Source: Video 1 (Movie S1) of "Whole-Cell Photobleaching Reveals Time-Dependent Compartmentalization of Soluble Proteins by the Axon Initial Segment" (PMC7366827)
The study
The authors use fluorescence loss in photobleaching (FLIP) in cultured rat hippocampal neurons. A small region of the soma is bleached again and again, and fluorescence is followed over the whole cell to study how proteins exchange between its compartments.

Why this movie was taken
It shows one live neuron after 5 days in vitro, co-expressing pHluoTM and mCherry (a soluble cytoplasmic protein). Only one channel is shown, taken to be pHluoTM from the caption and file order: a 39 kDa transmembrane protein with a pH-sensitive GFP that fluoresces at the cell surface. Single panel, pseudocoloured by intensity. Frames are maximum projections of spinning-disk confocal stacks (7-8 planes). The bleached zone, a 7.5 µm wide disk in the soma, is not drawn. The methods give one bleach every 30 s, starting after the 2nd or 4th time point. The printed clock runs from 00:00 to 02:00, labelled min; this does not fit 125 frames at 30 s, so real timing is unsure. The scale bar is probably 50 µm (stated for the companion movie).

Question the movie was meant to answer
How does pHluoTM fluorescence change over time in different parts of the neuron during repeated bleaching in the soma?

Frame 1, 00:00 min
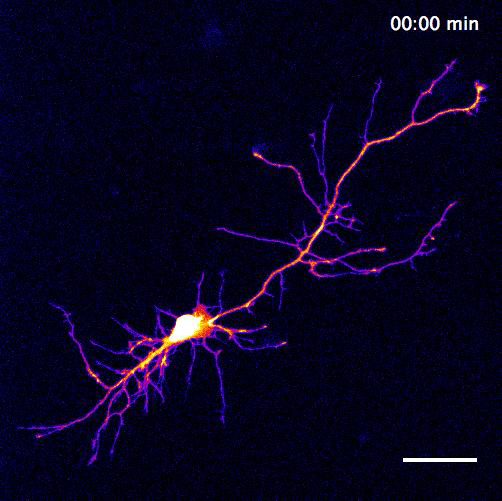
This hippocampal neuron, five days in culture, is a soma joined to its neurites by one continuous plasma membrane. pHluoTM spans that membrane with its pH-sensitive GFP facing outward, so it fluoresces at the surface and is quenched in acidic vesicles; copies in the near-neutral ER can also glow. Membrane proteins normally mix by lateral diffusion, supplemented by endocytosis, vesicle transport and exocytosis. FLIP probes this exchange: each somatic bleach destroys fluorophores irreversibly, so a neurite dims only as its bright molecules reach the soma and bleached ones replace them. Diffusion time grows with distance squared, so in other membrane systems nearby regions deplete first.

No bleaching effect is visible yet, and the cell is polarised and well labelled out to its tips. One long process, roughly 285 µm from soma to tip if the bar is 50 µm, leaves one pole and branches with small side twigs, probably the axon; its bright, widened end resembles a growth cone. A thick, tapering neurite with many branches leaves the opposite pole, and short processes, probably dendrites, surround the soma. The soma is far brighter, partly because projection stacks its large surface and perhaps an ER pool; its display is saturated, so early losses there could be hidden.

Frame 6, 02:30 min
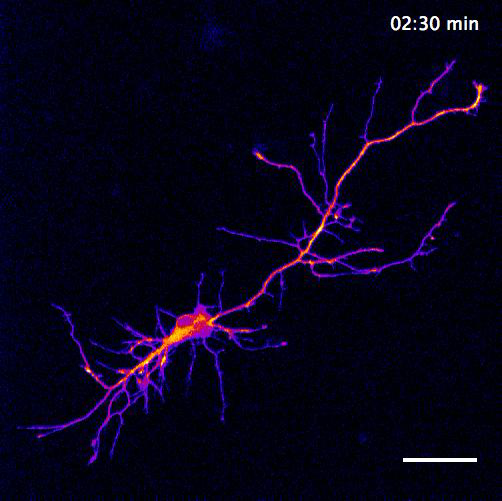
Repeated bleaching is now draining the somatic pHluoTM pool faster than fluorescent copies from the neurites can refill it. The soma is steady through 01:30, loses signal mildly on its axon-facing side by 02:00, then falls steeply by 02:30. This fits bleaching that began after the fourth time point, with 30 s between frames; the saturated display probably hid part of the first loss.

The loss extends well beyond a 7.5 µm disk. Mixing through plasma membrane and any ER pool probably contributes, but stray bleaching light may also, since membrane proteins typically diffuse only several micrometres in 30 s. The darkest oval, with its brighter rim, could be the bleached zone or the nucleus outlined by labelled membrane.

The thick dendrite's base dims slightly, while the distal axon, its growth cone and the far dendrites stay bright. Their pHluoTM has not yet measurably exchanged with the soma, as expected when transport time rises with distance.

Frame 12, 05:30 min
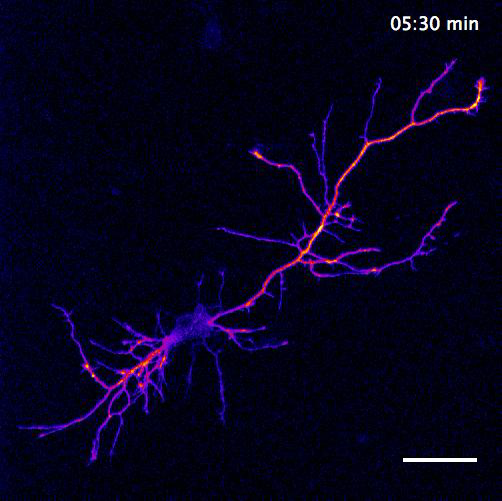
The bleached soma has become a sink for pHluoTM, with depletion now spreading into the neurites' bases. Somatic fluorescence falls fastest up to about 04:00, to a fifth of its starting level, then more slowly. This probably reflects early loss of a quickly mixing local pool, including any ER copies, followed by a remnant that bright protein from the neurites partly refills.

The somatic end facing the thick dendrite empties last, so the signal retreats into that dendrite, leaving a gradient that rises away from the cell body. Thin processes beside the soma dim too. The axon's loss is just as graded: its entry keeps about a third of its first signal, while the shaft some 25-30 µm farther out keeps about 70%. The dendrite shows nearly the same values at the same distances. A diffusion barrier at the axon's entry should leave a sharp step there, and none is seen for this protein.

The distal axon and growth cone hold their signal, which argues against strong bleaching by imaging itself. The dim oval keeps its rim while the surrounding soma drains, favouring the nucleus over the bleached disk.

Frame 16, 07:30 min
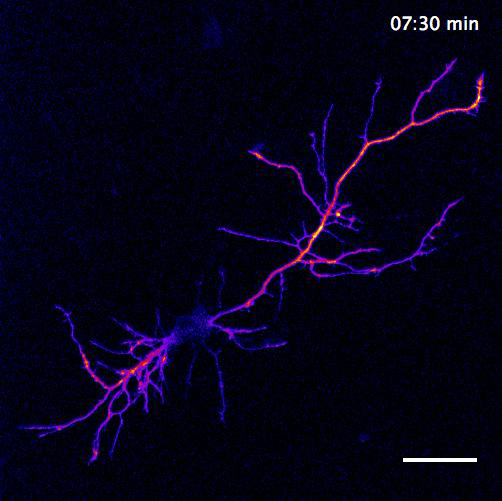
The soma is now almost empty of fluorescent pHluoTM, so further loss depends increasingly on bright copies arriving from the neurites. Its remaining signal fades slowly between 05:30 and 07:30 to a faint speckle, about 7% of the start, probably sparse surface or ER protein near the noise level. The possible nuclear rim has nearly gone too, as expected if it was ER-connected envelope or overlying membrane exchanging with the bleached pool.

Depletion reaches further out. The thick dendrite dims at its base and then along its proximal shaft, while its outer branches stay labelled. The axon's first stretch and the side processes beside its origin also dim, but the distal axon barely changes. This distance-ordered loss fits diffusion toward a somatic sink, though it cannot exclude transport by vesicles.

On the long dendritic side branch, a bright, widened patch is travelling outward: it sat about 10 µm from the branch base at 00:00 and lies near 27 µm at 07:30, leaving a fainter spot behind. A moving band of extra membrane and shaft width would do this, and it does not report bleaching-driven exchange. The axon's growth cone pushes its tip forward by about 4 µm and narrows.

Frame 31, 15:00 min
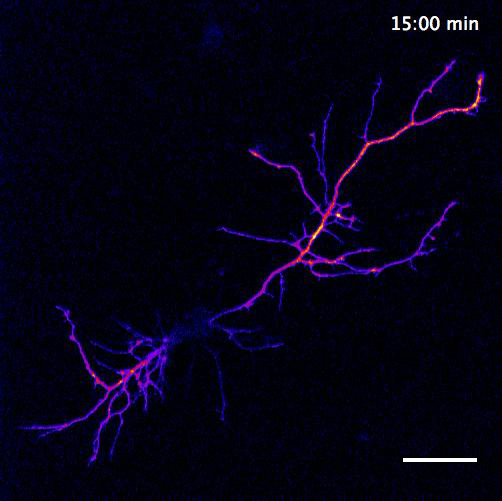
The thick dendrite and proximal axon now give up their pHluoTM to the soma, which bleaching holds close to background. Depletion weakens with distance: the first 30 µm or so of axon has lost half of its starting signal or more, and the dendritic trunk fades while staying brighter farther out. Short processes around the soma nearly disappear because they have little membrane reserve; the longer one outlasts them, its outer part still visible. These distances over about 13 min are plausible for membrane diffusion. The distal axon and growth cone remain bright. The far shaft has dimmed by about a fifth since the start, but evenly over more than 100 µm, so imaging bleaching or focus is likelier there than drainage.

On the long dendritic side branch, the bright patch goes on travelling outward, by about 19 µm between 07:30 and 14:00, and a side bump forms where it stops. Its pace, about 3 µm/min, is far slower than motor-driven vesicles but matches actin waves in cultured hippocampal neurons, which flare the membrane and widen the shaft as they pass (PMC4805541, PMC5741660), so it is probably such a wave carrying membrane ruffles. A second spot stays nearer the branch base.

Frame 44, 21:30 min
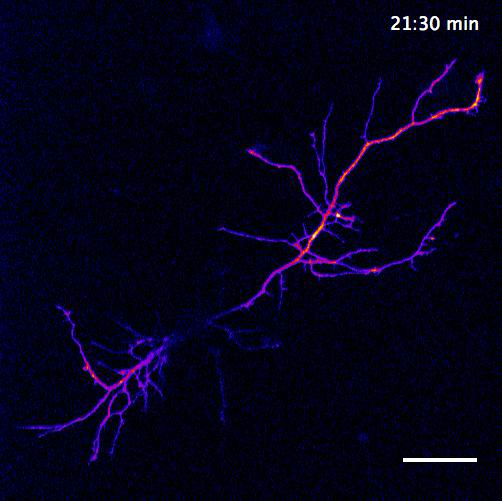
The soma keeps draining its neurites, but depletion now advances slowly, as expected for diffusion over growing distances into a nearly empty sink. The faint somatic haze sinks almost to background. The axon's first 20 µm or so has lost more than three quarters of its signal and the shaft 30-40 µm out more than half, with a weaker loss reaching a few tens of micrometres beyond; the distal axon and growth cone stay bright and no longer dim. The dendritic trunk fades mainly near the soma. The long thin process beside the cell body is strongly depleted at its base but keeps a faint outer remnant; the processes near the axon also dim, so even these small reserves take time to empty.

The long dendritic side branch seems to carry a second outward patch. It reaches a persistent bright spot, where the signal peaks near 19:30, then a side bump appears beyond it by 21:30. Roughly 2 µm/min again suits an actin wave, though pHluoTM cannot show actin. The earlier bump has flattened, so this membrane remodelling is probably transient and locally supplied.

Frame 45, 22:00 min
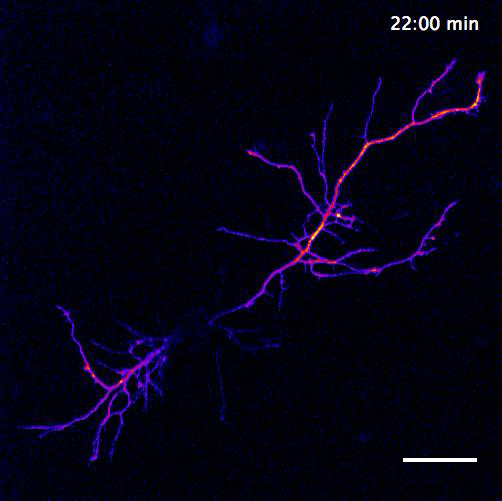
The neuron barely changes over this single 30 s step, as expected now that pHluoTM drains mainly from increasingly distant membrane. Typical membrane proteins diffuse only a few micrometres in that time, so one more bleach removes little beyond the few bright copies that have just reached the soma. The soma stays near background, while fluorescence still rises outward along the thick dendrite and the axon, and the distal axon stays bright. Slight differences in the faint short processes are within frame-to-frame variation.

The long thin process beside the soma can still be traced faintly toward its base, so its membrane probably still carries a small flow of bright protein from the outer part to the soma.

On the long dendritic side branch, the bump and the neighbouring bright spot stay in place, so the proposed second wave shows no clear further advance.

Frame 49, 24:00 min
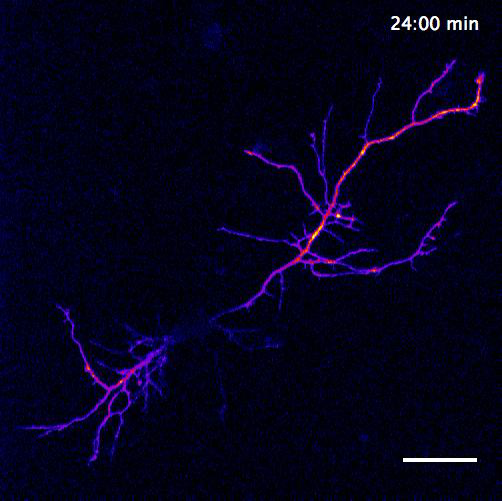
The neuron's exchange is now slow enough that four more 30 s steps produce no clear new depletion. The soma remains a nearly empty sink. Its residual haze and the thin process beside it vary in opposite directions between neighbouring frames, so the fainter process and slightly stronger haze at 24:00 more likely reflect focus or noise than protein movement. The gradients along the thick dendrite and proximal axon persist, consistent with a small continuing flow of bright pHluoTM toward the soma, while the distal axon and growth cone still hold theirs.

Local membrane remodelling continues independently of this drainage. On the long dendritic side branch, the bump shrinks somewhat by 24:00 beside a persistent bright spot, with no outward advance, which suits transient ruffling. On a short twig off the thick dendrite, a small swelling becomes rounder and more distinct by 23:30 and remains at 24:00, probably a local fold or varicosity concentrating membrane; an internal compartment is also possible.

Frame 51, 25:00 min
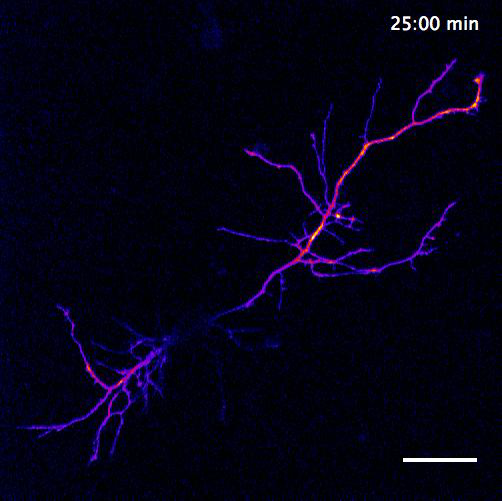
The neuron's pHluoTM exchange still shows no clear new depletion after two more 30 s steps. The soma stays near background, and both gradients persist, rising outward along the axon and the thick dendrite. The faint short processes around the soma vary from frame to frame, so they show neither new loss nor refilling.

Small-scale membrane remodelling goes on at the periphery. The swelling on the short twig off the thick dendrite is dimmer and less round by 25:00, so it was probably a passing fold or mobile compartment rather than a stable varicosity. At the far end of the axon, bright signal in the growth cone gathers into a more compact patch on one side, and the tip of an axonal side branch looks broader at 25:00. Both would suit actin-driven rearrangement of the tip membrane, but over so few frames this is tentative. These local changes redistribute labelled membrane without revealing loss to the soma. On the long dendritic side branch, the persistent bright spot holds its place.

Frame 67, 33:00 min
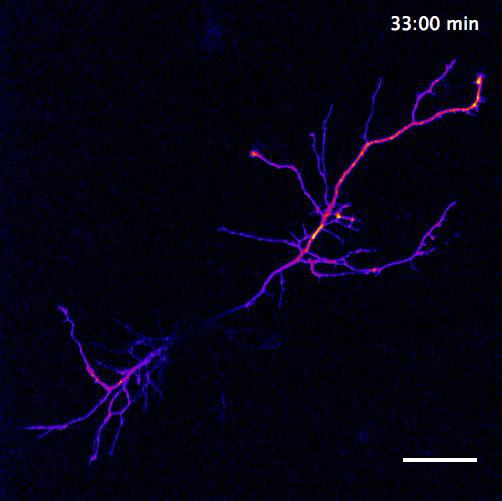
The somatic sink is still pulling pHluoTM out of the nearby neurites, and over eight minutes the slow loss becomes readable. The axon's entry segment loses about a third of what it still had, the next tens of micrometres about a tenth to a fifth, and the distal axon almost nothing, so this is drainage graded by distance and not imaging bleaching alone. The dendritic trunk dims mainly at its base, with a weaker loss farther out. The short processes beside the axon and the long thin one are close to background at 33:00. They flicker between frames, so the decline is more reliable than their final brightness.

Membrane remodelling is clearer. An axonal side branch pulls its tip back by roughly 3 µm, mostly by 26:30, undoing much of a slow extension made since the start, then holds there as a compact, brighter end, probably a growth cone folding up its membrane. On the long dendritic side branch, the bright spot I called persistent spreads several micrometres toward the trunk from about 30:00, so it is not a fixed structure. The twig swelling is round again from 26:30 to 29:30, then flattens, which supports a transient fold or mobile compartment.

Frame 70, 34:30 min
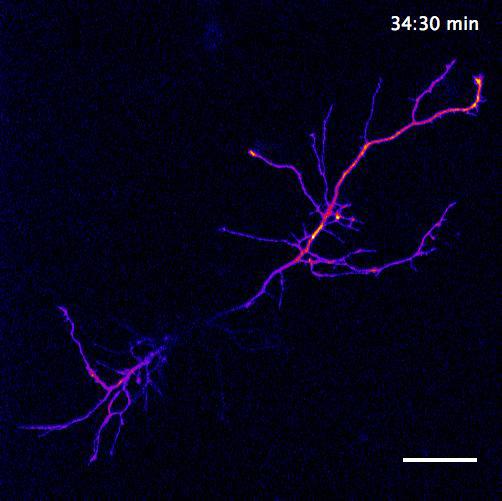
The neuron's drainage into the bleached soma continues too slowly to add clear new loss over 90 s. The soma stays near background, and fluorescence still rises outward along the dendritic trunk and proximal axon. The long thin process and those beside the axon can be traced faintly again at 34:30, so they still hold a little bright pHluoTM. Their flicker is too large to count this as refilling.

Membrane rearrangement is faster than this exchange. The swelling on the short twig off the thick dendrite, elongated at 33:00, rounds up by 34:00 and stays distinct at 34:30. Its repeated return to about the same place favours a recurring local fold over a passing compartment, although neither is proven. On the long dendritic side branch, the paired bright spots become one main spot that has dimmed by 34:30, probably through local spreading or a shape change rather than loss to the soma.

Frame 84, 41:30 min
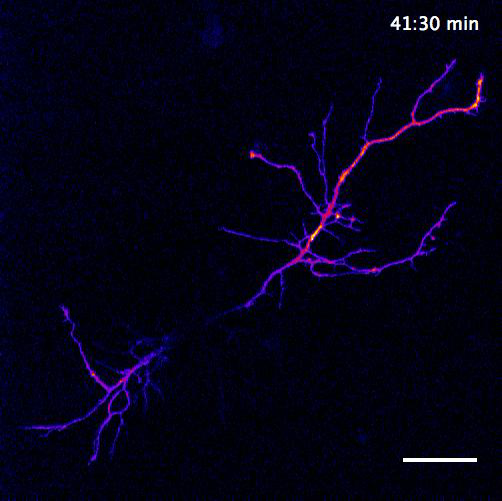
The soma still drains pHluoTM from its neighbours, and seven more minutes of bleaching make the slow loss readable again. The dendritic trunk dims further, most at its somatic end, and the branches beyond it now lose about a tenth of their remaining signal too, while the distal axon loses none. Imaging bleaching should touch both, so the drain has probably reached the outer dendritic arbor. The axon's entry stays a faint strand leading into brighter shaft. The long thin process and those beside the axon flicker, then sink almost into background by 41:30, as expected for small membrane reserves close to the sink. The distal axon stays bright, so exchange over its length remains slower than this recording so far.

The outer membrane keeps rearranging. On the long dendritic side branch, the dimmed spot is bright again by 35:30, fluctuates, and stays as a compact spot to 41:30; this supports a local shape change rather than loss to the soma. That branch's tip becomes knobbier, and the twig swelling stretches by about 37:00-38:00 and has nearly faded by 41:30. The axon's growth cone stretches from a compact patch into a narrower streak, probably actin-driven reshaping.

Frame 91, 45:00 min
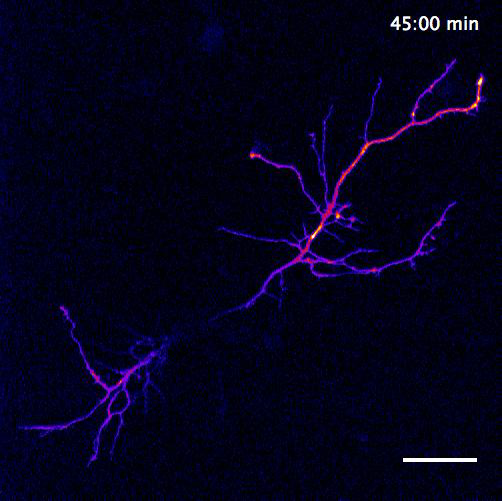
The neuron's slow drainage into the bleached soma shows no clear new step over these 3.5 minutes. The soma stays near background, and the axon's entry and the short processes around the cell body only flicker. The dendritic trunk and proximal axon keep their outward-rising gradients, so bright pHluoTM is probably still trickling inward at a rate too low to resolve here.

Local membrane rearrangement remains faster. On the long dendritic side branch, the compact spot spreads into a dimmer patch several micrometres long, extending toward the trunk from about 42:00 and staying spread to 45:00. This repeats its spreading after 30:00 and suits a ruffle flattening out. Along the proximal axon, a short thin stub on the shaft lengthens unevenly until, at 45:00, it appears to reach a neighbouring twig, whose outer part looks more beaded; this is probably an extending filopodium, though its low signal makes it tentative. Farther out, a small bright spot flickers on near the base of the axon's distal side branch from about 42:30 and is strong at 45:00, and the growth cone's tip brightens, probably through local membrane folding or gathering.

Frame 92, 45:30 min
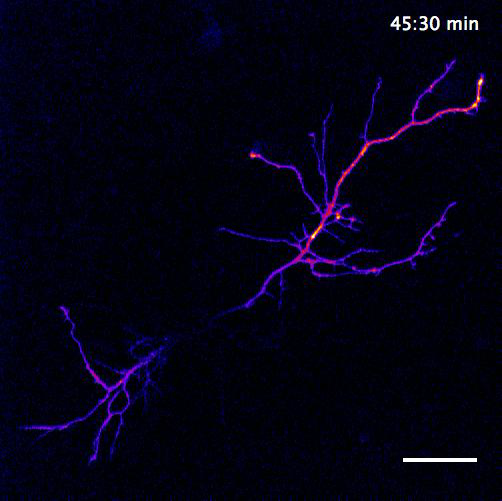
The neuron's drainage into the bleached soma gains no readable step in this single 30 s interval. The somatic haze, the axon's entry and the somatic end of the dendritic trunk look slightly fainter, while some thin dendritic processes are easier to trace. Such mixed changes are within the usual flicker, and the outward-rising gradients persist, so any inward trickle of bright pHluoTM stays below what one step can resolve.

Fine membrane structures vary faster. Beside the proximal axon, the thin strand now stops short of the neighbouring twig, which looks straighter and less beaded. A filopodium pulling back would fit, but noise could also hide its faint tip, so the link noted at 45:00 was not stable. The small bright spot at the base of the axon's distal side branch has largely faded, suggesting a brief fold or passing compartment, while the growth cone stays bright. On the long dendritic side branch, the spread patch remains extended and looks smoother, still consistent with a flattened ruffle.

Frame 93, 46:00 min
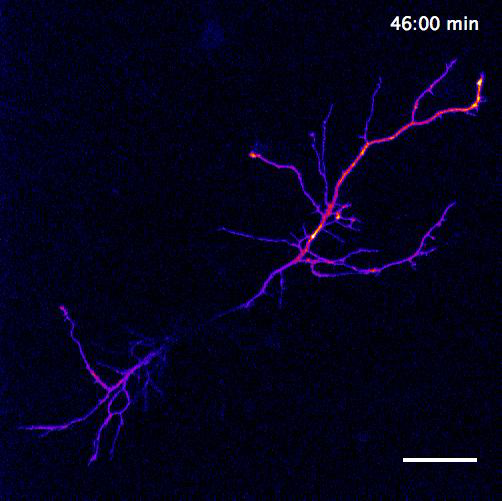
The neuron's pHluoTM drainage again gains no readable step in 30 s. The soma stays near background, the thin processes around it and the axon's entry only flicker, and both outward-rising gradients persist. Any bright protein still reaching the soma is too little for a single step to show.

The peripheral membrane keeps changing shape. The tip of the long dendritic side branch, broad and dim at 45:30, is now a smaller, brighter knob, and the shaft just behind it looks more sharply bent. A growth-cone-like tip drawing in or folding would concentrate labelled membrane this way without new protein, but a focus change could contribute. Nearer that branch's base, the spread patch stays extended, with a slightly brighter core. Beside the proximal axon, the thin strand has shrunk to a faint stub, so a retracting filopodium now looks more likely than noise, although its signal remains low.

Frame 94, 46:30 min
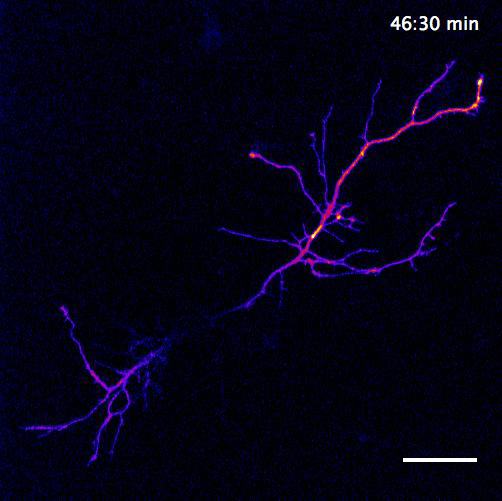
The neuron's drainage into the bleached soma again shows no readable step in 30 s. The soma stays near background, both outward-rising gradients persist, and the short processes beside it look blurrier without a consistent loss, so any trickle of bright pHluoTM remains below the frame-to-frame flicker.

At the tip of the long dendritic side branch, the compact knob loosens into a dimmer, more elongated end, while the shaft behind it keeps its kink, now slightly sharper. The brightening at 46:00 was therefore brief. A fold in the tip membrane opening out would spread the same labelled protein over more area, and the persisting kink suggests the branch end really changed shape, but focus could account for the dimming. Nearer the base, the spread patch stays in place. On the axon's distal side branch, the bright spot that had faded returns near the base, so that stretch of membrane gathers repeatedly; a recurring fold now fits better than a compartment passing through. Beside the proximal axon, the faint stub can hardly be made out, too close to noise to say whether the filopodium has gone.

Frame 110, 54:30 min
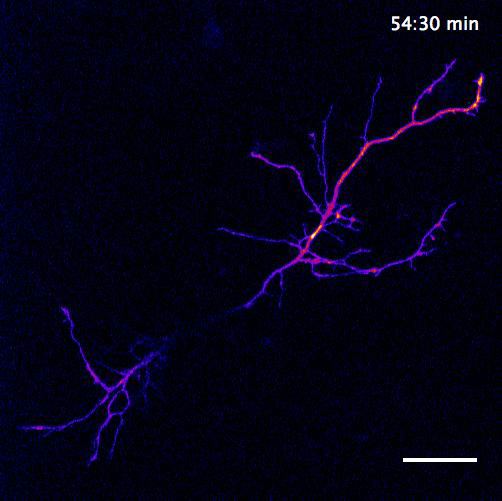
The neuron keeps feeding pHluoTM into the bleached soma, and eight minutes is again long enough for the slow loss to show. The axon's entry strand fades toward background, while the shaft beyond it is easily traced. The dendritic trunk loses roughly a fifth of its remaining signal at its somatic end and about a tenth out into its branches, so the whole dendritic arbor is now slowly draining. The main axon loses less than a tenth beyond its first tens of micrometres, and the distal axon almost nothing; at that level slow exchange and imaging bleaching cannot be separated.

Peripheral membrane changes shape sooner. On the axon's distal side branch, the bright spot flares repeatedly, most strongly at 49:30, creeps a few micrometres outward and fades by 54:30, probably a recurring ruffle or fold. The axonal side branch that retracted earlier loses its compact bright end gradually between about 47:00 and 54:30, too far from the soma for drainage; the folded tip probably opened out, and some membrane may have moved away, since the tip's total signal falls too. On the long dendritic side branch, the kink behind the tip straightens and the spread patch dims by 54:30, consistent with temporary bending and ruffling. Another dendrite's far end gathers a compact bright patch from about 50:00, probably a local fold or varicosity.

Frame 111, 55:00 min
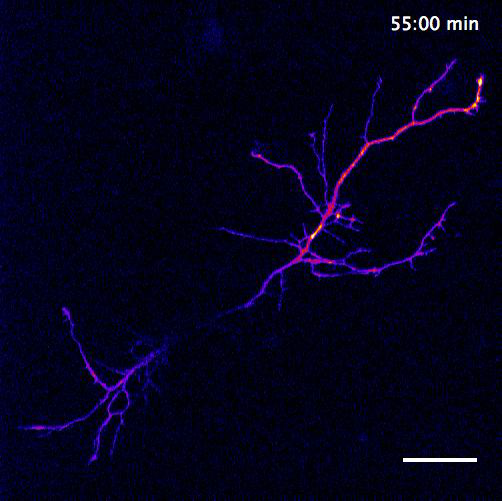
The neuron's drainage into the bleached soma shows no readable step in this 30 s interval, as expected when bright pHluoTM must travel from ever more distant membrane. The axon's entry strand can be traced farther toward the soma again, so its fade at 54:30 was partly flicker: the strand is strongly depleted but probably still a path for a trickle of bright protein. The short processes around the soma vary in both directions, and both outward-rising gradients persist.

On the long dendritic side branch, the tip looks slightly fuller and brighter, and the dimmed patch nearer its base regains a small bright core. Local folding or gathering of membrane could do this without new protein, but one frame is too little to call it a new ruffle. The bright patch at the other dendrite's far end stays in place, so it outlasts a single-frame fluctuation, still consistent with a local fold or varicosity.

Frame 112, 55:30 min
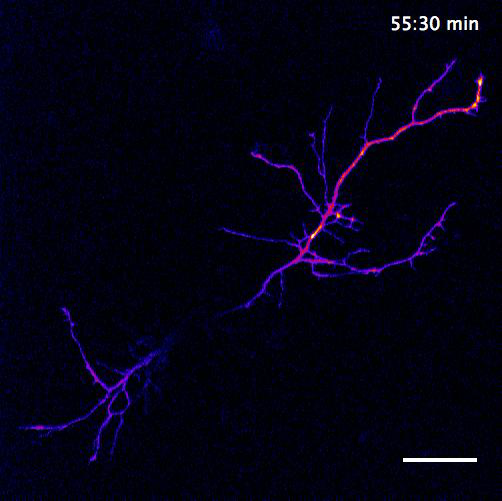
The neuron's drainage into the bleached soma again gains no readable step in 30 s. A faint haze over the soma and the short processes beside it is slightly easier to see, while the axon's entry strand is traceable over a shorter stretch. These opposite changes sit within the flicker of nearly empty membrane, so they show neither refilling nor new loss. The trunk and proximal axon still brighten outward.

On the long dendritic side branch, the small bright core that returned to the patch at 55:00 has dimmed again, so it was not the start of a new ruffle. The tip looks slimmer, and a small bump now stands on the shaft just behind it, possibly a local fold or the base of a filopodium, though one frame cannot tell. The compact patch at the other dendrite's far end stays in place, consistent with a longer-lasting fold or varicosity.

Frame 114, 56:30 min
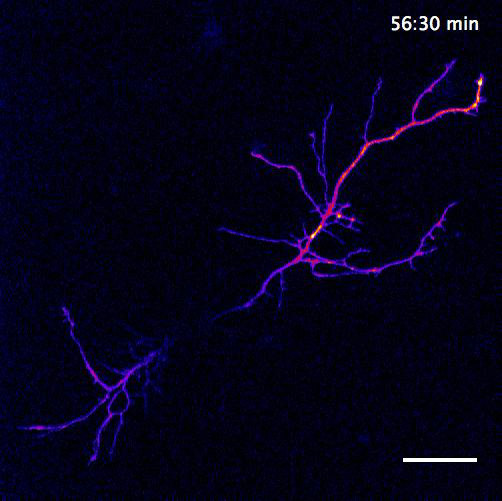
The neuron's drainage into the bleached soma still gains no readable step over these two 30 s intervals. The somatic haze sinks almost to background by 56:30, yet the axon's entry strand is easier to follow and the long thin process is faintly traceable again. A small shift in focus toward the thin, flat processes would explain both better than refilling, which should have passed bright pHluoTM through the soma or drawn it visibly from the shaft. The dendritic trunk and proximal axon keep their outward-rising gradients.

On the long dendritic side branch, the bump behind the tip persists and the terminal stretch looks more crooked, so the bump was not single-frame noise; a local bend or fold is likely. The patch nearer that branch's base has a brighter core at 56:00 and 56:30, so its dimming at 55:30 was brief, probably fluctuating membrane folding. The compact patch at the other dendrite's far end stays in place.

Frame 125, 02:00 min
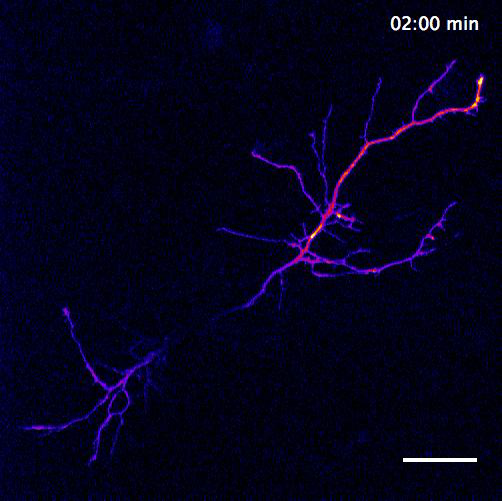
After about an hour of bleaching, the soma is still a nearly empty sink, and the neuron's pHluoTM loss still depends on distance. The clock passed 60:00, so this is about 62:00, and the unbroken 30 s steps fit 125 frames at the stated interval. Over these 5.5 min the dendritic trunk and axon entry lose about another tenth of their remaining signal, the distal axon almost nothing. The shaft some 50-75 µm from the soma now keeps about 40% of its starting signal, the distal axon about three quarters. Treated as simple diffusion into a sink, this spread needs an apparent coefficient of roughly 0.5-1 µm²/s. A GFP-tagged single-pass receptor in other living cells moved at 0.2-0.4 µm²/s (PMC5579168), so diffusion is a reasonable main route without a barrier, but ER mixing, vesicles or stray bleaching light may add to it.

Outer membrane still remodels locally. The crooked end of the long dendritic side branch straightens and gathers into a brighter knob by about 59:00, lasting to the end, while the core nearer its base brightens around 59:00-60:00, then fades. On a long axonal side branch, a small knob beside the shaft, present since the start, brightens mildly again, which suits a lasting protrusion or varicosity whose membrane or focus fluctuates.

